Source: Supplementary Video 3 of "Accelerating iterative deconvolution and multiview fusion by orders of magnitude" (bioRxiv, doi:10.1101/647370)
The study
The authors develop and test computational methods for processing fluorescence microscopy data, including Richardson-Lucy deconvolution with different back projectors, image registration and deep learning, on samples from single cells to cleared mouse tissue.

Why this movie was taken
It is a live time-lapse example for the deconvolution part of the study. U2OS cells (human osteosarcoma line) were transfected with ERmoxGFP, a green fluorescent marker of the endoplasmic reticulum (shown in greyscale), and imaged one day later. No drug or other perturbation is described. Volumes were acquired by instant structured illumination microscopy (iSIM; 60x, NA 1.42 oil objective, 0.5 µm axial steps), one every 2 s for 150 time points (printed clock 0 to 298 s). Each frame is a maximum intensity projection of a volume deconvolved with one iteration using a Wiener-Butterworth back projector; bleaching was corrected computationally. Single panel. Scale bar 5 µm.

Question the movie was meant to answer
How does this deconvolution perform on time-lapse iSIM volumes of a live cell, and what can be seen of the labelled endoplasmic reticulum over about 5 min?

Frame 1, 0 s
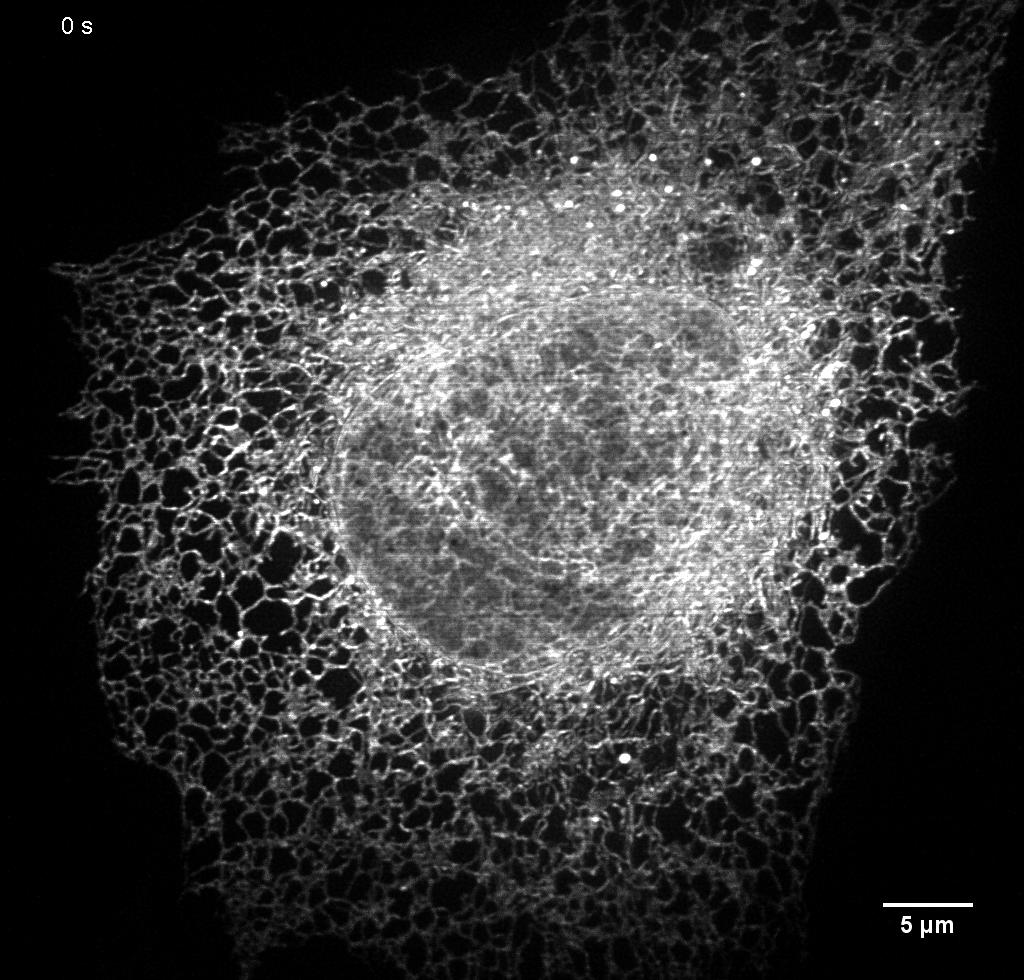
The endoplasmic reticulum (ER) is one continuous membrane compartment running from the nuclear envelope to the cell edge, and ERmoxGFP reports where its lumen lies. Known from other work, reticulons and related proteins curve the membrane into tubules, atlastins fuse tubules into three-way junctions, and motors or growing microtubule tips pull new tubules out. Junction sliding, fusion and retraction then constantly redraw the mesh, which carries proteins, lipids and calcium through the cell. With no perturbation, a volume every 2 s tests whether single tubules can be followed through this ordinary remodelling.

At 0 s this flat, spread cell has an intact, well-connected ER. Tubules in the thin periphery join mostly at three-way junctions and enclose polygons mostly about 0.5–1.5 µm across, the largest about 2.5 µm, and some reach into pointed corners of the cell margin. Around the nucleus the ER is much denser; the projection stacks layers there, so sheets and packed tubules cannot be separated. A fine rim marks the nuclear envelope, and the mesh across the nucleus is probably ER above or below it, plus envelope folds. Rounded gaps probably hold organelles that exclude the ER, while the scattered bright puncta could be marker aggregates or marker in other compartments. There is no widespread fragmentation or swelling that would suggest stress.

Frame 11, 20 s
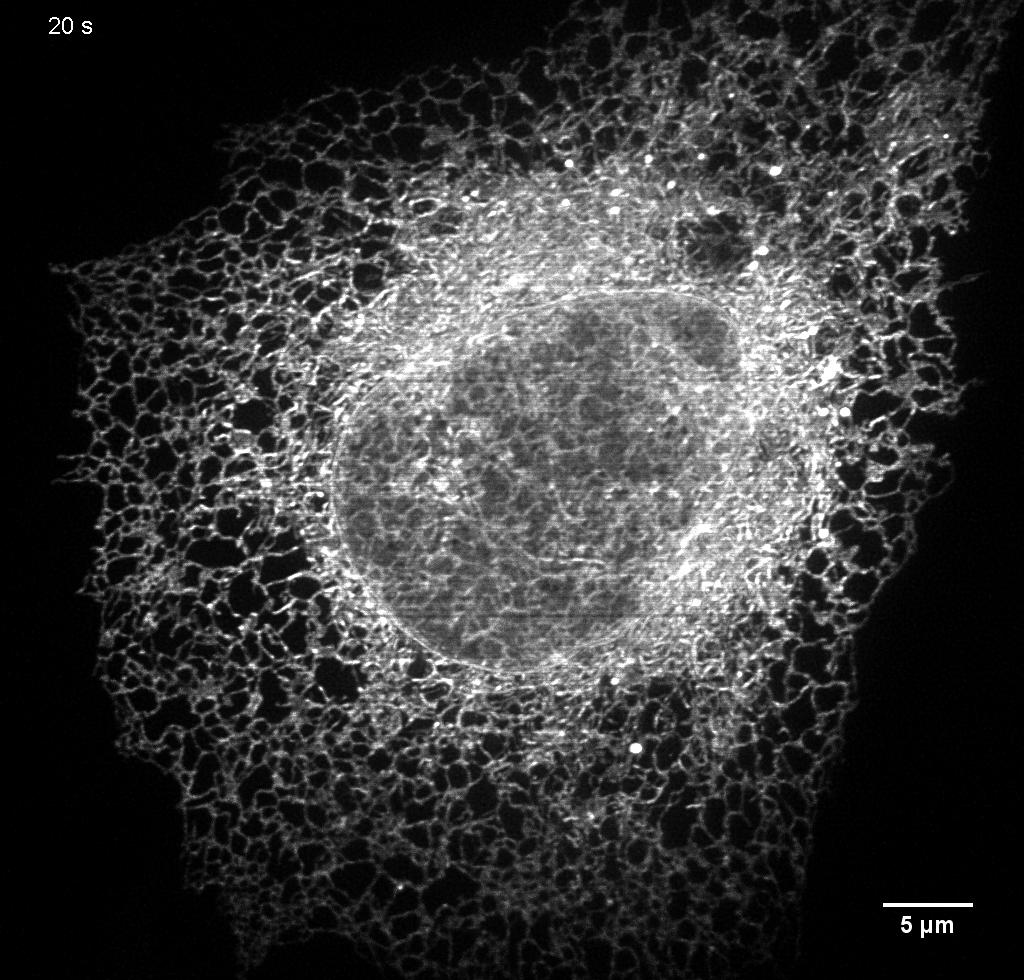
The peripheral ER keeps its overall architecture but rewires locally within 20 s, as expected of an unperturbed tubule network. The widest polygon beside the nucleus is cut down step by step: a tubule projects into it with a free end at 8 s and spans it to the perinuclear ER by 10 s. At least this link therefore forms by a tubule reaching across, probably followed by atlastin-mediated fusion. Other polygons nearby change outline, while the cell margin barely moves, so the membrane is rearranging inside a nearly stationary cell.

The large rounded area just beyond the nucleus stays in place as the mesh around it shifts, but fine strands already cross it at 0 and 20 s. It is therefore poor in ER rather than empty, as expected where ER threads through a region crowded with other organelles.

The largest punctum below the nucleus and one above it each move about 1 µm, while neighbouring puncta move less, so these are independently mobile bodies, perhaps vesicular.

The ER signal over the nucleus thins and the envelope rim becomes clearer, through either ER redistribution or slight focal drift. A line across the nucleus persists, consistent with an envelope fold.

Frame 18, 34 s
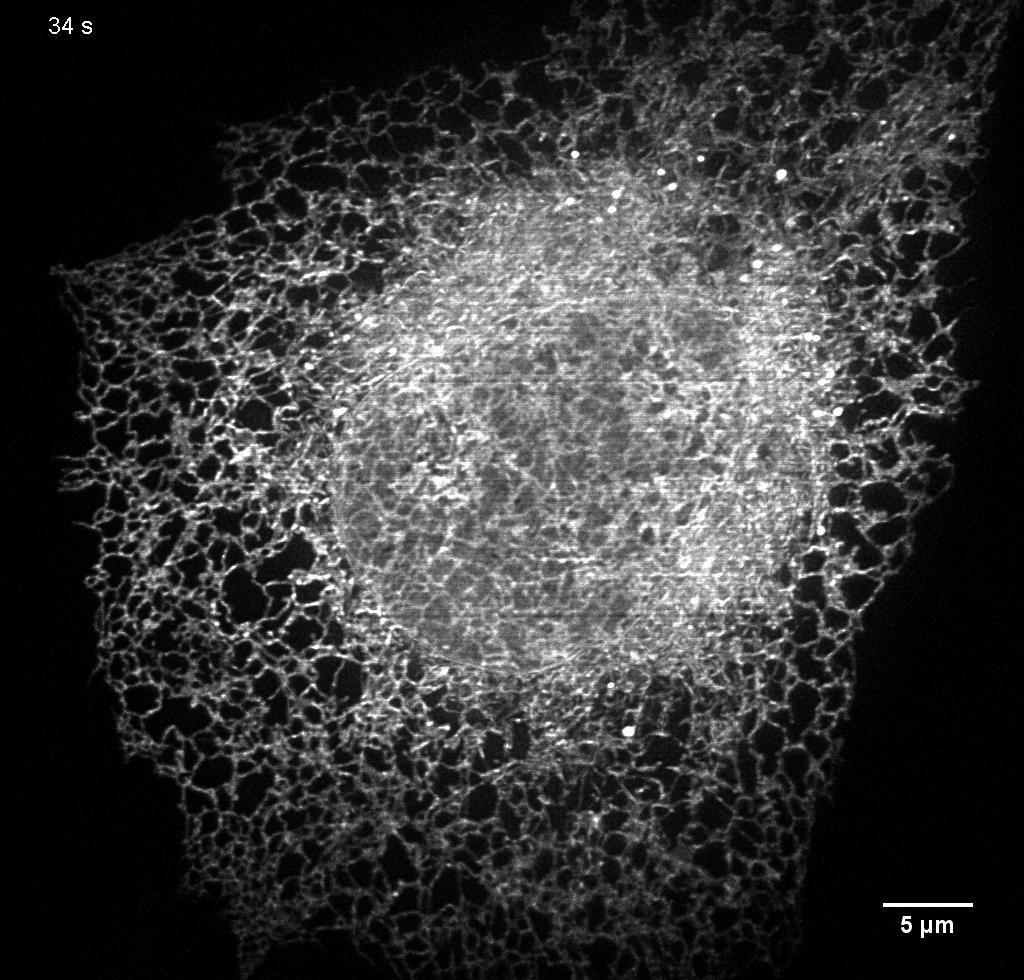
The peripheral ER keeps rewiring by small local steps without losing connectivity. In the widest-meshed region beside the nucleus, two neighbouring polygons open into one larger space by 30 s. The tubule between them kinks near its perinuclear end at 28 s and lies folded along the far wall 2 s later, so its end probably slid round the space and the tubule joined the neighbouring mesh instead of being lost. Known from other work, membrane tension drives such junction sliding (PMC11494354).

Close by, a tubule about 1 µm long ends blindly inside a polygon from 22 s, and its tip stays put while polygons around it change shape. A blind tip under tension should retract, so something probably holds it. The cell margin is still nearly fixed.

The largest punctum creeps about 1 µm toward the nucleus, mostly by 28 s, then slows, which suits intermittent transport but does not prove it.

Between 32 and 34 s the envelope rim fades abruptly as mesh over the nucleus strengthens and partly covers the ER-poor area beyond it. That speed and coordination favour a focal or cell-height shift over ER redistribution, here and probably in the earlier opposite change.

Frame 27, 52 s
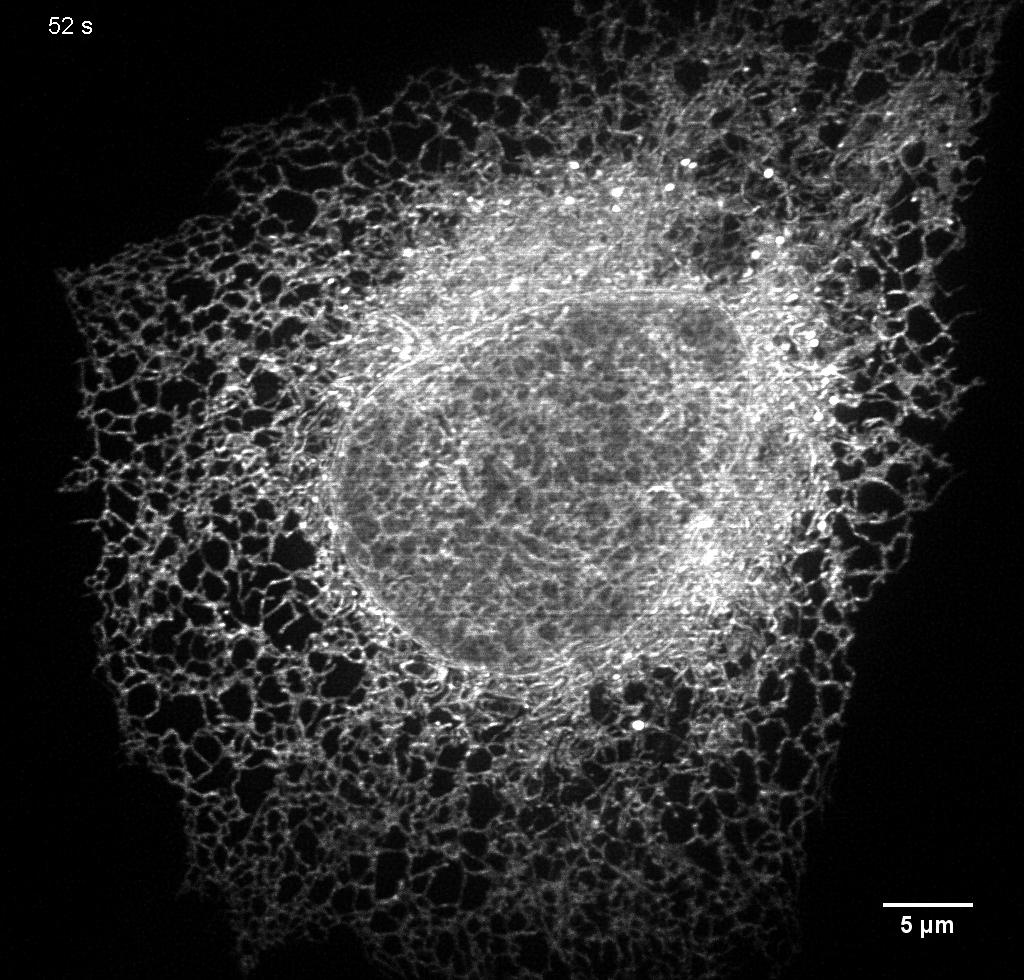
The peripheral ER replaces a connection it recently lost, and the route is visible. In the space beside the nucleus that had merged from two polygons, a tubule rooted in the perinuclear ER bends into the space from 36 s, swings across it with a free end between 38 and 42 s, and bridges it by 46 s. It still divides the space at 52 s, so its tip has probably fused with the far wall, in other work the step atlastin carries out. Loss and regain within about 20 s fits a steady-state network whose connectivity holds while its links turn over. The neighbouring blind-ended tubule keeps its tip in the same place throughout, and the margin still hardly moves.

The nuclear envelope rim sharpens again by 40 s, and the ER-poor rounded area just beyond the nucleus darkens with it, further supporting a focal or cell-height shift. The brightest patch of ER mesh over the nucleus is also weaker by 52 s, with the same ambiguity.

The largest punctum stays nearly still until about 48 s, jumps about 1 µm within 2 s and partly returns by 52 s. That suits a brief pull, by a motor or by the membrane around it, more than smooth drift.

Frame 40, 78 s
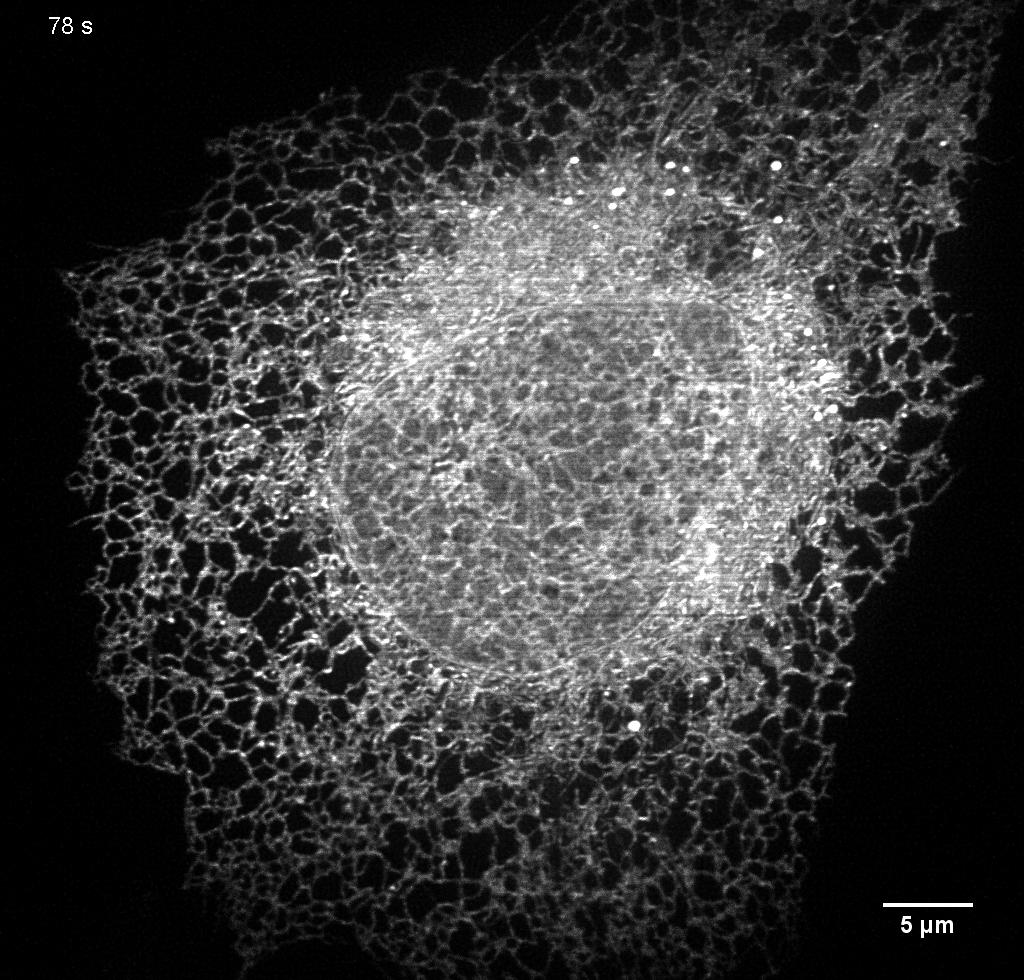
The peripheral ER enlarges one polygon at its neighbours' expense. Beside the nucleus, the recently subdivided region opens from about 64 s into a space about 3.5 µm long and 1.8 µm wide by 78 s. Its boundary tubules remain unbroken from 66 to 76 s while a three-way junction slides outward and the small polygons beyond it shrink, so the growth comes mainly from junction sliding. In other work, membrane tension drives such sliding and loop closure, and growing tubules offset it (PMC11494354). A short blind-ended stub projects into the space throughout, and the longer blind-ended tubule nearby still keeps its tip in place. The cell margin stays nearly fixed.

The envelope rim fades at 60 s, sharpens by 64 s, stays clear at 74 s and fades again by 78 s, when mesh also covers the ER-poor area beyond the nucleus. Repeated reversals within seconds fit focal or height shifts. The bright mesh over the nucleus persists, so its weakening at 52 s was not lasting redistribution.

The largest punctum moves about 0.8 µm by 70 s, then returns by 74 s. This weakens steady one-way transport; bidirectional motor pulling or being carried by surrounding ER or cytoplasm would fit.

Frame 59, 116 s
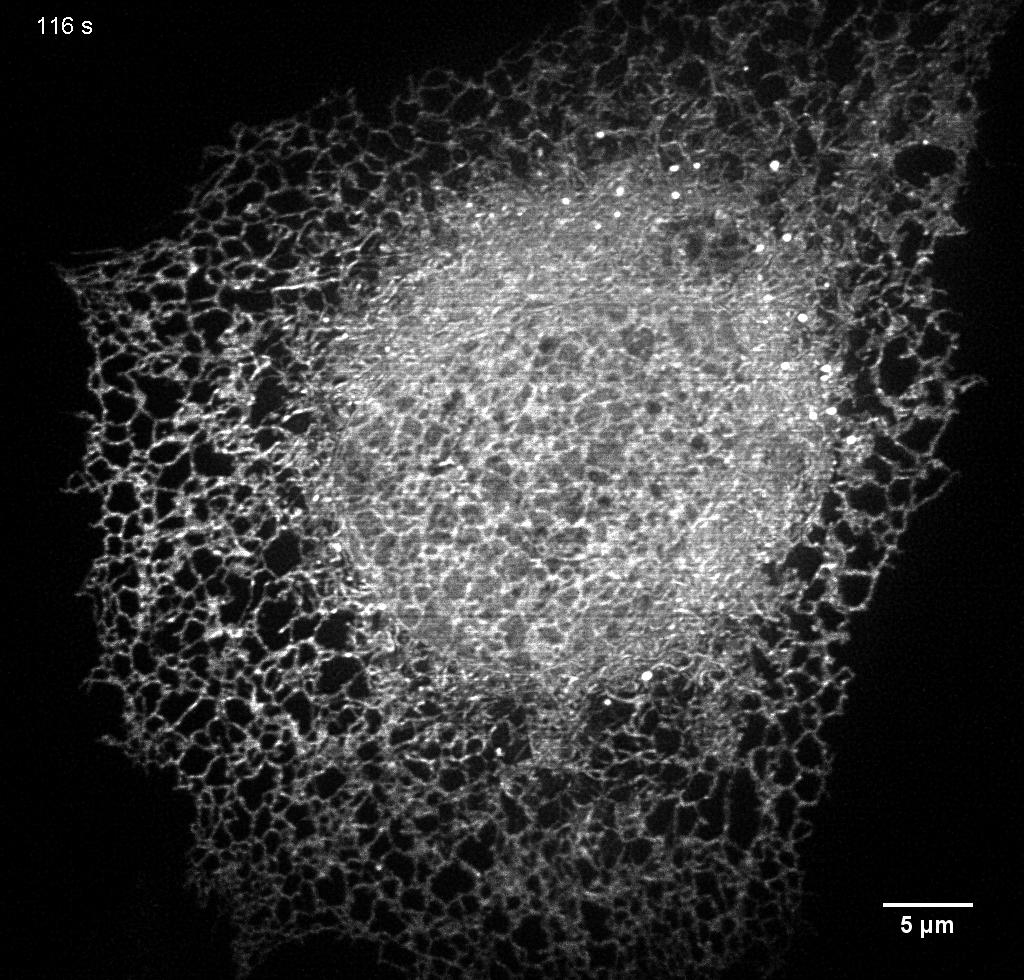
The peripheral ER keeps turning over its links, and near the upper-right corner of the cell it clears a larger territory. A gap barely 2 µm long at 78 s grows steadily in densely packed, almost sheet-like ER to an oval about 3.4 by 2 µm by 116 s, outlasting the flicker of nearby polygons. Widening by junction sliding along its rim, or an unlabelled organelle pushing ER aside, could each explain its smooth outline. Beside the nucleus, the space seen at 78 s is divided by long slanted tubules, while the blind-ended tubule next to it keeps its tip in the same place.

The largest punctum wanders within about 1.5 µm until 110 s, then makes its clearest run, covering about 2.4 µm toward the nucleus by 114 s and stopping there by 116 s. It is visible in every 2 s step, so it is the same body. An average near 0.6 µm/s, with a peak near 0.9 µm/s, is compatible with dynein-driven transport, though no motor or microtubule is labelled.

The envelope rim stays clear from 90 to 110 s, then almost vanishes by 116 s as the bright mesh patch over the nucleus no longer stands out. This probably reflects another focal or height shift.

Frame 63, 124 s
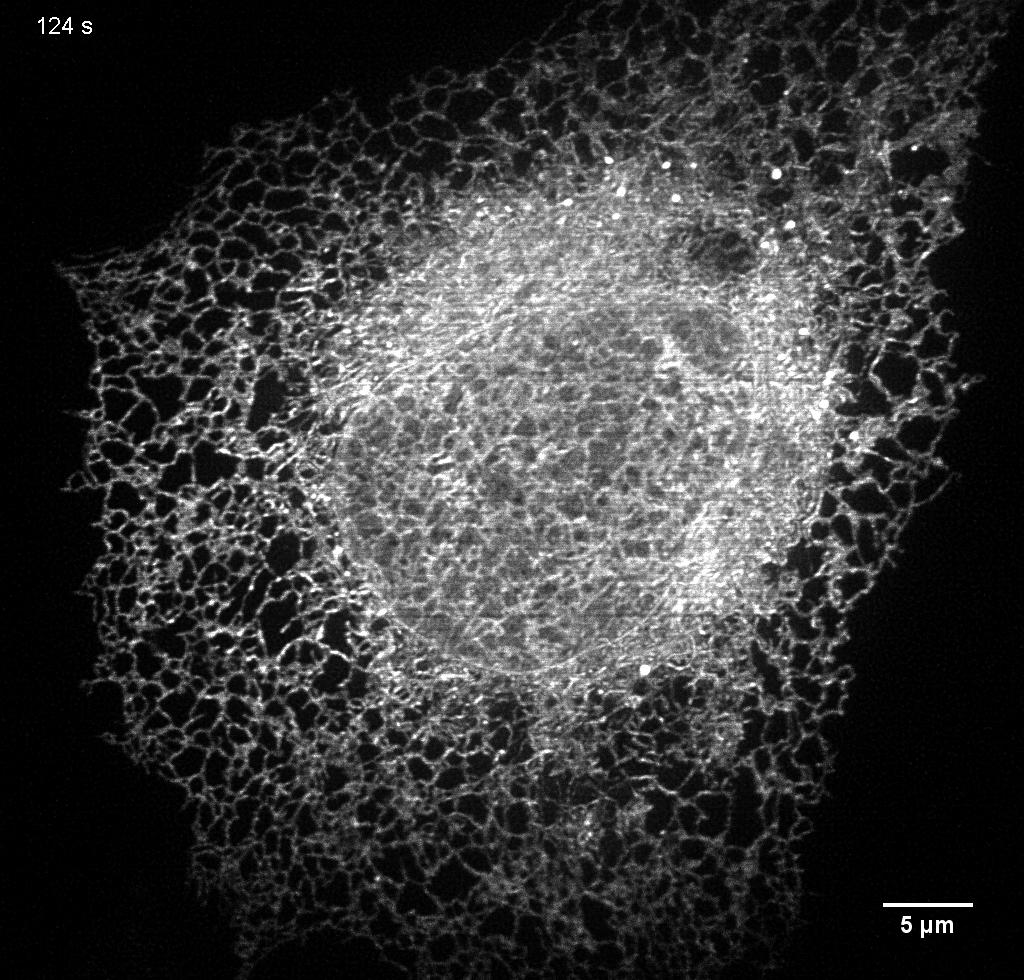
The ER over the nucleus is probably coming back into the imaged depth rather than rebuilding. The envelope rim and the ER-poor area beyond the nucleus sharpen within one 2 s step, by 118 s, and the bright mesh patch returns by 120 s in its former place and holds to 124 s. Its disappearance at 116 s therefore need not have been ER loss, which supports the focal or height-shift reading.

The peripheral ER is comparatively quiet in these 8 s. Beside the nucleus, the large six-sided polygon, the long slanted tubules below it and the blind-ended tubule keep their places, and only short links among the smaller polygons shift. Turnover is therefore uneven, with some parts of the mesh holding while others are redrawn. The oval clearing near the upper-right corner persists, but its outline becomes more angular. That weakens the idea of a rigid organelle inside it, though a soft vacuole or an ordinary large polygon would still fit.

The largest punctum barely moves over these 8 s, while focus recovers. A run followed by a pause fits intermittent transport.

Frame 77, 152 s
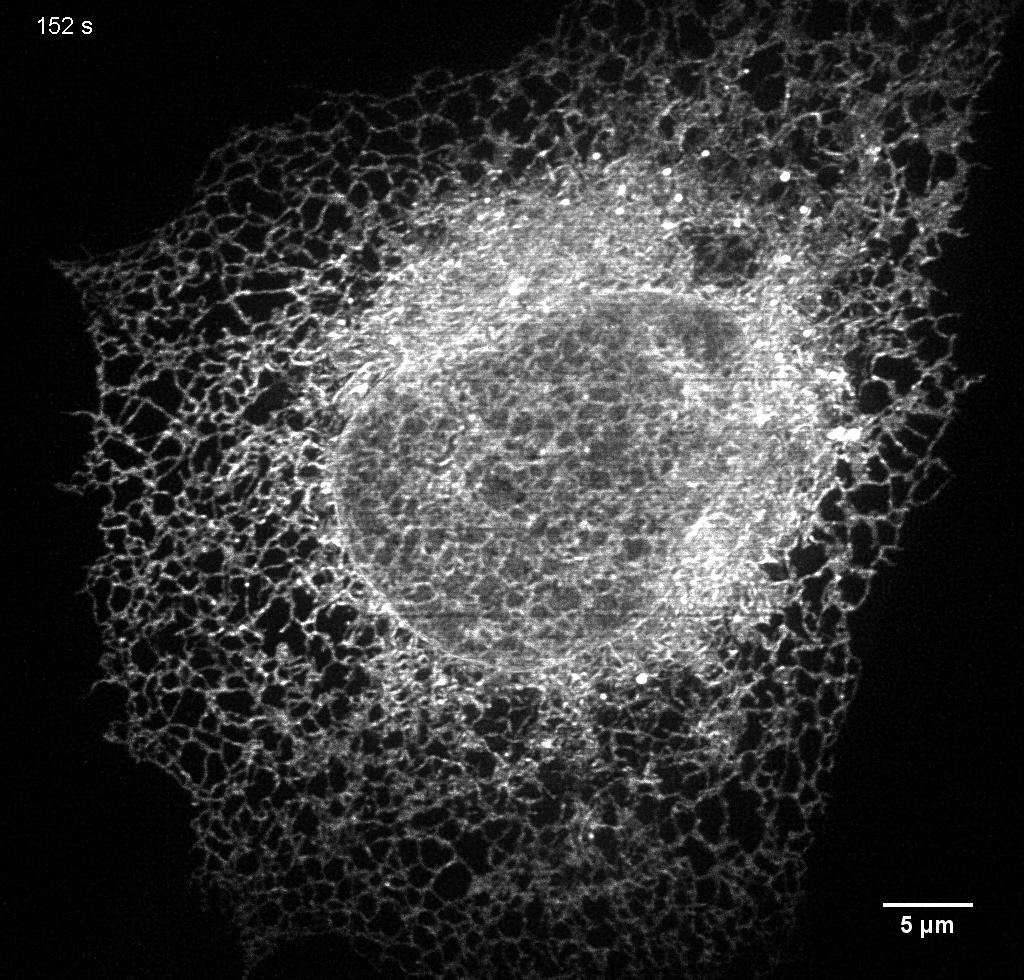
The peripheral ER shifts locally toward a finer mesh while staying connected. Beside the nucleus, the large six-sided polygon that had held since about 90 s narrows from 136 s and is split into small compartments by 152 s. A tubule crosses it from about 138 s, probably after extension and fusion, with junction sliding. The blind-ended tubule and one long slanted tubule nearby survive, so turnover is uneven.

The clearing near the upper-right corner gains thin crossing tubules from about 138 s, and they divide it at 152 s. This favours an ordinary, long-lived polygon over an organelle.

The nuclear rim fades at 134 s, then stays mostly clear from 138 s, with fine strands still crossing the ER-poor area at 152 s. Depth alone therefore does not explain its coverage.

The largest punctum stays within about 0.6 µm, a long pause. Beyond the nucleus's far edge, three separate puncta at 140 s draw together over about 12 s into one bright cluster by 152 s. Movable bodies are therefore converging, perhaps along shared tracks or at a common contact site, which ER packing alone would not produce.

